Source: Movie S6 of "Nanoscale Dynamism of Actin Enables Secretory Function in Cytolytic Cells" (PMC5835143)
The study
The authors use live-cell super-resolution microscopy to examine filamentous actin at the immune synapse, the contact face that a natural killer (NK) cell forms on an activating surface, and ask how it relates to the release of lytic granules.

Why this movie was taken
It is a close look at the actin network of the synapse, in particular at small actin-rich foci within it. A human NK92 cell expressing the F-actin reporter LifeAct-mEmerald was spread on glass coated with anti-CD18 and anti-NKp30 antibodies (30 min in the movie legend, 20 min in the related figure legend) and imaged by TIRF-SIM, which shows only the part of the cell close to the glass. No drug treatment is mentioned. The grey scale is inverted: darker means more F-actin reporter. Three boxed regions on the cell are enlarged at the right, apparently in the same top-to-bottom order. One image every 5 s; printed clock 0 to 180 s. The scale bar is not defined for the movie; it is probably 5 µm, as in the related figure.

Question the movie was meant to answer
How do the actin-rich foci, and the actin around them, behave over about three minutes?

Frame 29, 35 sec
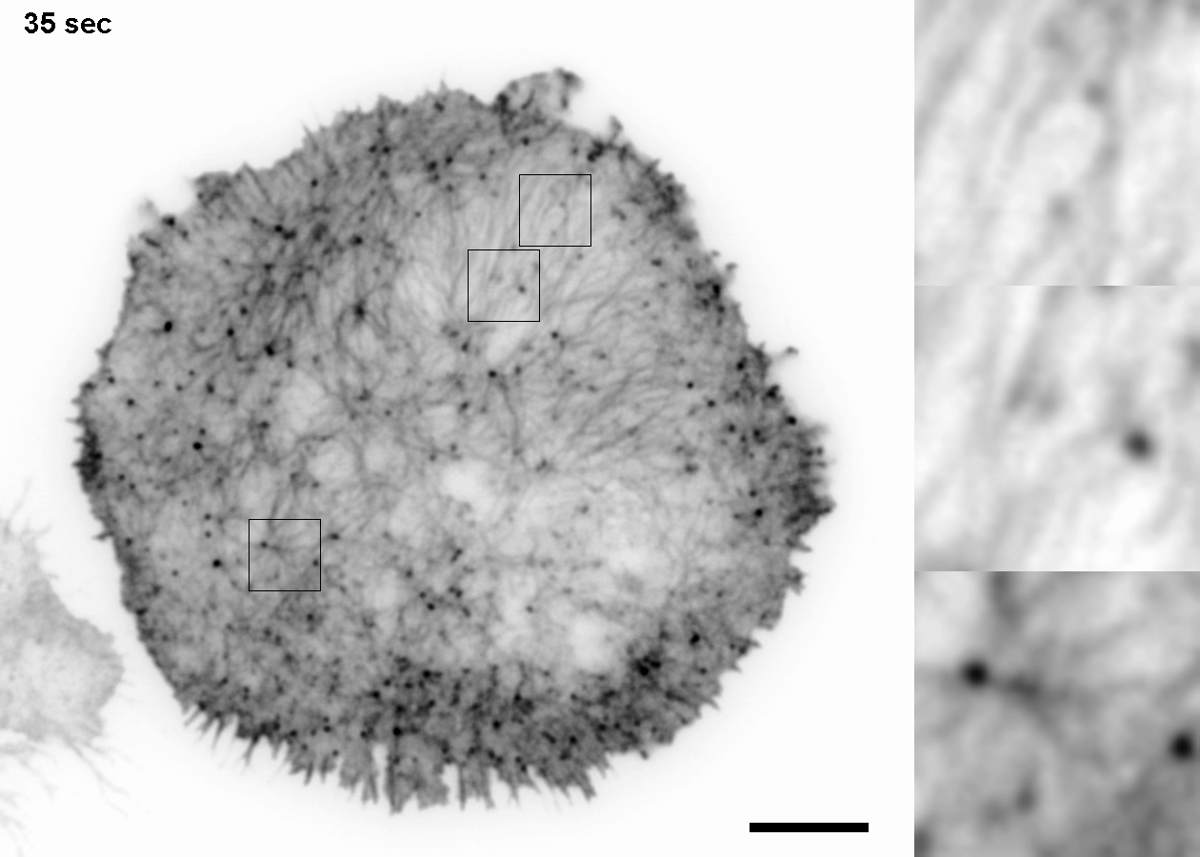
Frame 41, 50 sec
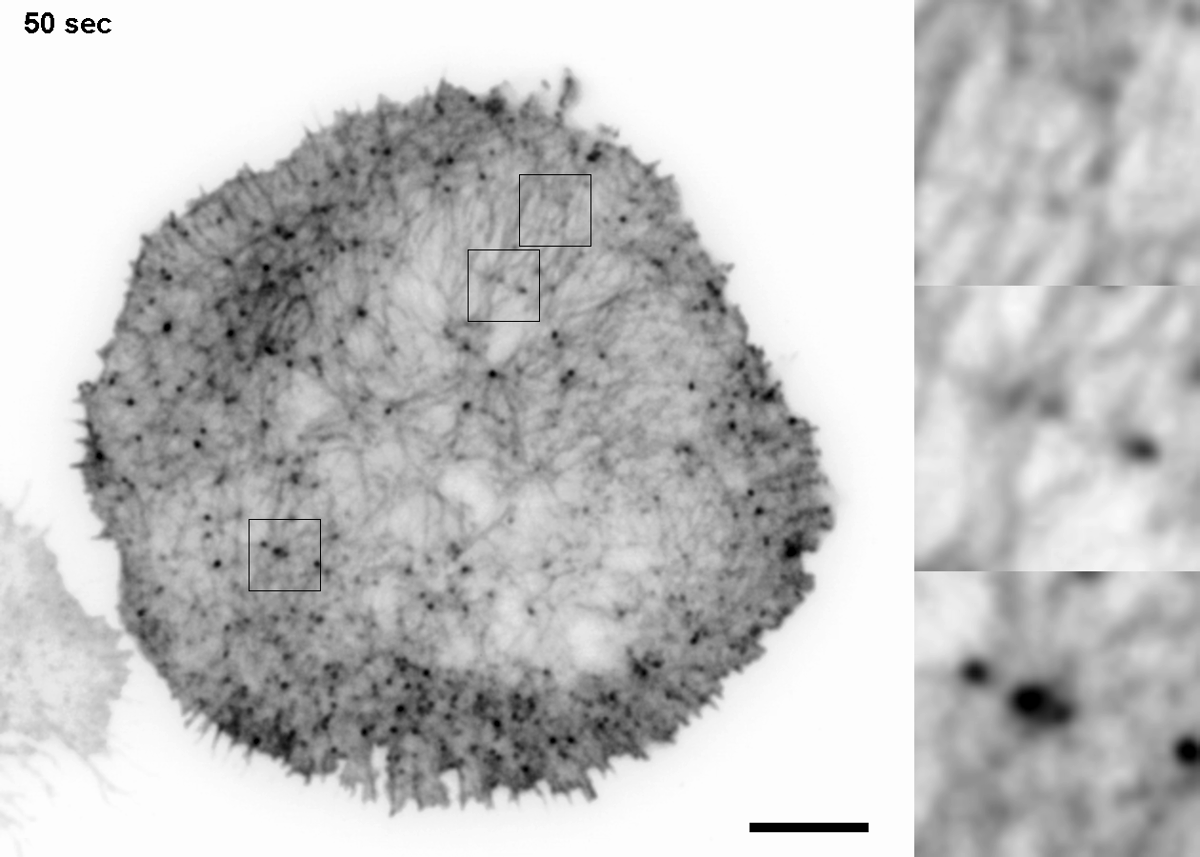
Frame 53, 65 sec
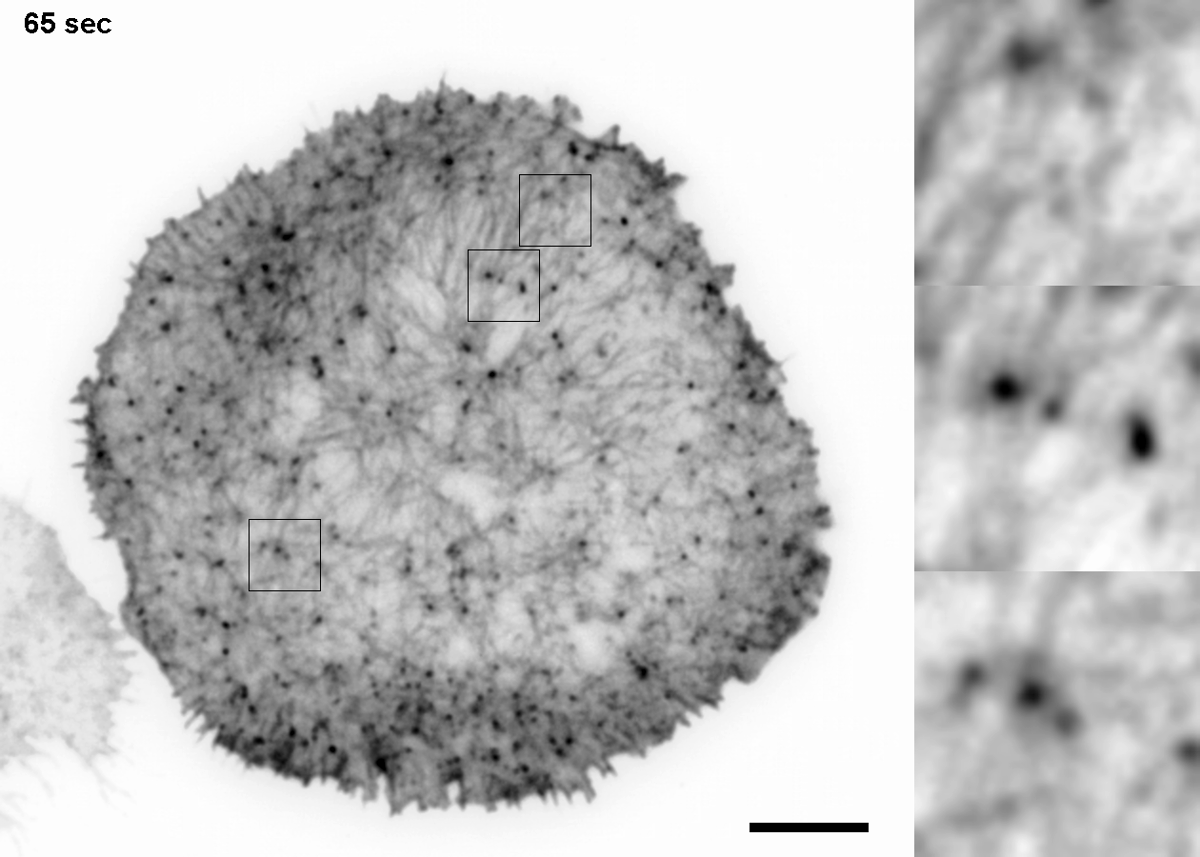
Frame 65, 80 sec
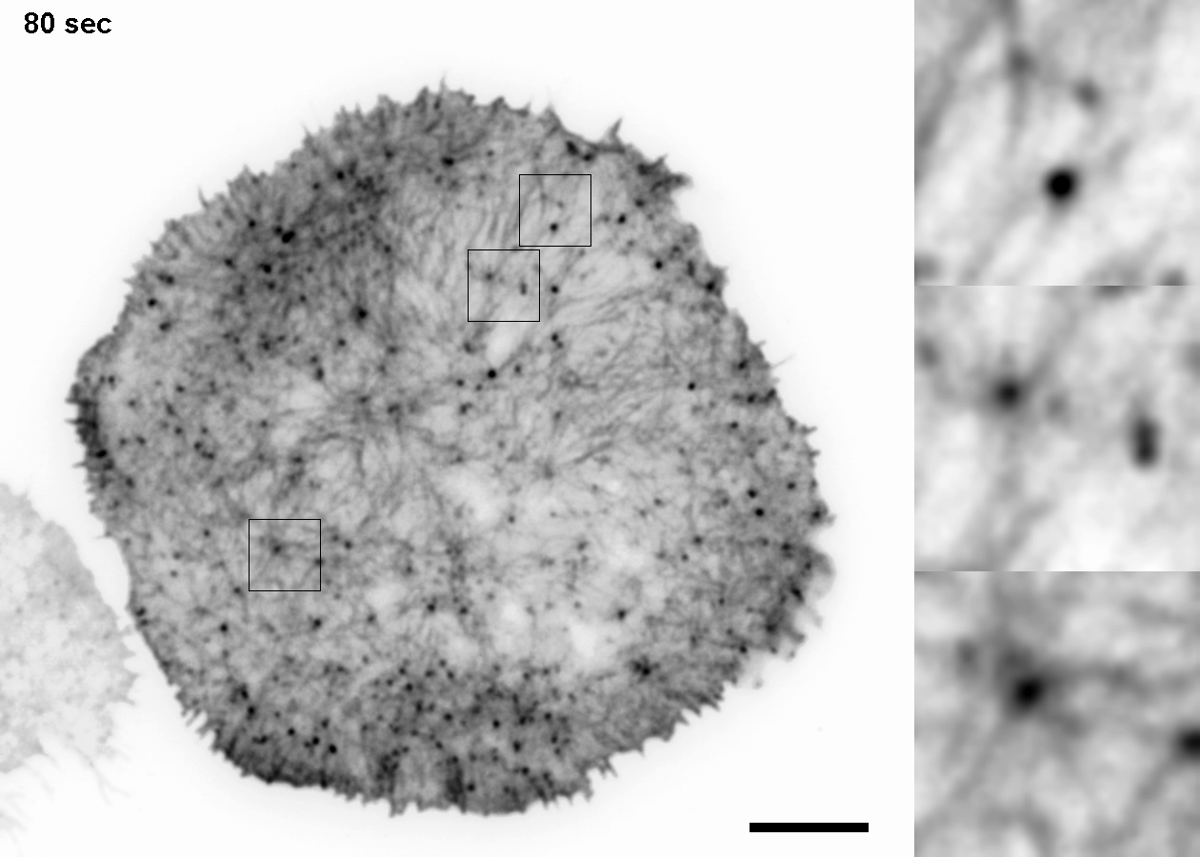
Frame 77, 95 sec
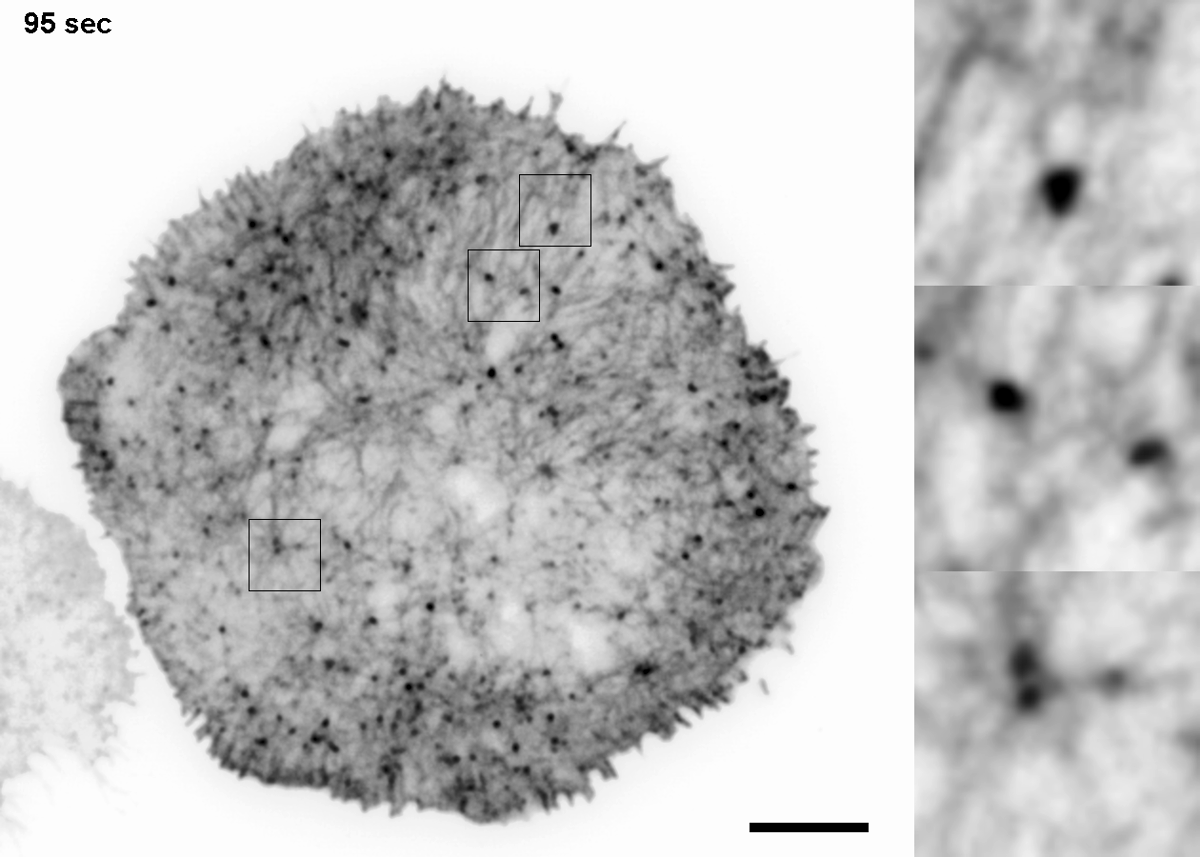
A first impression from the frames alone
Foci re-form at the same few sites after apparent loss, in all three boxes. Seen: in the upper box a weak focus appears at about 30 and 45 s close to where the intense focus assembles at 75 s. That focus disperses by 175 s and compact actin returns there at 180 s. In the middle box the right-hand focus breaks up by 105 s, and an elongated focus is back at almost the same spot from 145 to 175 s. The left-hand focus fades by about 140 s and a small compact one returns near its old place at 175-180 s. In the lowest box the central site is lost by 115 s and reoccupied from 125-130 s, and a side position used at about 15-60 s regains a lobe at 135-145 s. By eye the returns lie within roughly 0.1-0.2 µm, if the bar is 5 µm. The notes treated this as a property of one site; it seems more general. Inference: the F-actin is disposable but the site is remembered, for example by an integrin or NKp30 cluster, retained WASP-family activators, a membrane pit, or an antibody-rich spot on the glass. Foci would then be repeated firings of fixed sites, so lifetimes measured from LifeAct would understate site lifetime. The boxes were chosen by the authors, so the sample may be biased.

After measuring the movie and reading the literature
A minority of vanished actin spots return
In natural killer cells, about one in eight actin spots that vanished for at least 15 seconds was followed, within the three-minute movie, by a new spot at almost the same place, several times more often than chance, but most places stayed empty and why some refill is unknown.

NK cells spread on activating antibodies form small actin-rich foci that mostly last under a minute. The first reader saw foci return to old positions in all three boxes and proposed that sites are remembered while the actin is disposable.

The tests this needs are clean loss, return above chance, repeat in other cells, and a marker of the persistent site. The boxes fail the first: none of the listed returns meets a strict rule of 15 s of emptiness. Several are dimming without loss, or lie 0.24 um away. The last test cannot be run, because the movies opened carry no marker of WASP, integrin or coated antibody. A substitute came out against the claim. Sites that stayed free of strong foci through Arp2/3 inhibition did not predict foci after washout beyond the null (x1.6-1.7 against null maxima of 1.7-1.8).

The middle two tests are passed. In the main cell 38 of 311 vacated sites refired within 0.15 um, against 2% at matched places. After also matching residual signal it is about 10% against 2-3%. With the site at mesh level, 15 of 173 still refired, x3.7 over the surround, while randomly displaced births give about 1. It repeats in 38 of 146 sites in mmc3, and in 54 of 423 and 249 of 834 sites in mmc8 before CK666 and after washout. Field drift moves the site correlation with the specimen, so it is not a camera-fixed pattern.

The effect has limits. In the main cell 273 of 311 sites were not seen to refire, so foci as a group are not shown to be repeated firings. Longer gaps leave few events, with intervals reaching chance. In mmc8 before the drug the excess is gone by 60-120 s. Weak mesh peaks recur near chance in the main cell but at twice chance in mmc8 washout, so a stable mesh node may be part of the cause. Refiring sites keep more signal in the gap, so incomplete loss is another part. A broad lift of the membrane is unlikely.

The paper prints these boxes and the lifetimes, and Fig 3 shows the experiment; neither they nor the passages read mention return to old sites. Actin foci in B-cell synapses are the nearest known case that I opened. What is left as new is a modest recurrence statistic in about four NK cells. Co-imaging WASP, beta2 integrin and coated antibody, or using a mobile bilayer, would identify the cause.

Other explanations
1) Incomplete loss (dim remnant re-brightens). For: most box returns; the 38 refiring sites keep mean LoG 8.5 in the gap, against about 1 for vacated sites in general, and a mesh-level cut leaves 15. Against: that subset still shows x3.7 [2.0-5.9]. A remnant at or below mesh level cannot be excluded. 0.35 as main cause.
2) Stable mesh nodes or fibre crossings. For: weak and mid peaks also predict foci in mmc8 washout (x2.0 [1.8-2.2], x2.7), and weak pre-drug sites do. Against: weak peaks are near chance in the main movie, mmc8 pre-drug (x1.2) and mmc3 (x1.55 [0.97-2.17]; but x1.8 [1.1-2.6] against matched controls). 0.25.
3) Receptor, activator or membrane cluster: fits, untested. 0.25.
4) Antibody-rich spots on glass: field drift of about 1.8-3.6 px between early and late frames is shared by all regions, so glass and cell cannot be separated. 0.1.
5) Local focus density or analysis bias: matched controls and jittered births give about 1 (single mmc3 jitters reach 1.8, intervals include 1). <0.05.
6) Fixed SIM/camera pattern: site peak moves with the measured field drift; no periodic FFT peaks, though a thin axial line from residual image lines is present. 0.02.
7) Membrane lift: surround falls 4% (s.e. 2.5%) in gaps; nanoscale lift untested. 0.1 as contributor.

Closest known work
Nearest opened: PMC6917489 (search passages only): Arp2/3 actin foci in B-cell synapses, with lifetimes, displacement and constant turnover; foci and fibres are often generated from each other. Same kind of structure; left as new: NK cells and a quantified same-site recurrence, not seen in those passages.
PMC4355629 (opened, a check, passages): WASP-dependent foci at T-cell synapses; no recurrence in passages seen.
PMC5511353 (opened, a check, passages): clathrin plaques as actin-controlled hubs where pits form; same idea of a reusable membrane site, different structure.
Abstract only: PMC5316839 (HeLa actin vortices), PMC10202956 (podosome height oscillations, close to the incomplete-loss rival), PMC4179490 (long-lived beta2 integrins in podosome clusters).

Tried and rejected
- Memory through CK666 with no actin in between: not supported; quiet sites fall inside the null. The right cell had only 10 such sites. This withdraws my earlier reading of checks.
- Fading memory (zero-shift x1.0 in late washout): explained by field drift, now measured in six regions.
- Strong-focus specificity as a rule: rejected for mmc8 washout, where weak peaks recur at x2.0.
- CK666 as a no-foci control: bright spots fell but did not vanish by my detector.
- Right cell of mmc8: 24 sites, too few alone; best-shift values in washout only x7.5 vs null maximum 6.6 and x4.3 vs 4.9.
- Failed runs: a check gave no output (redone, 21-22); the registration part of a check crashed (redone, 41); box-line removal in a check was wrong (fixed, 13).
- Intervals treat sites as independent; there are few cells, so cell-to-cell variation is not estimated.

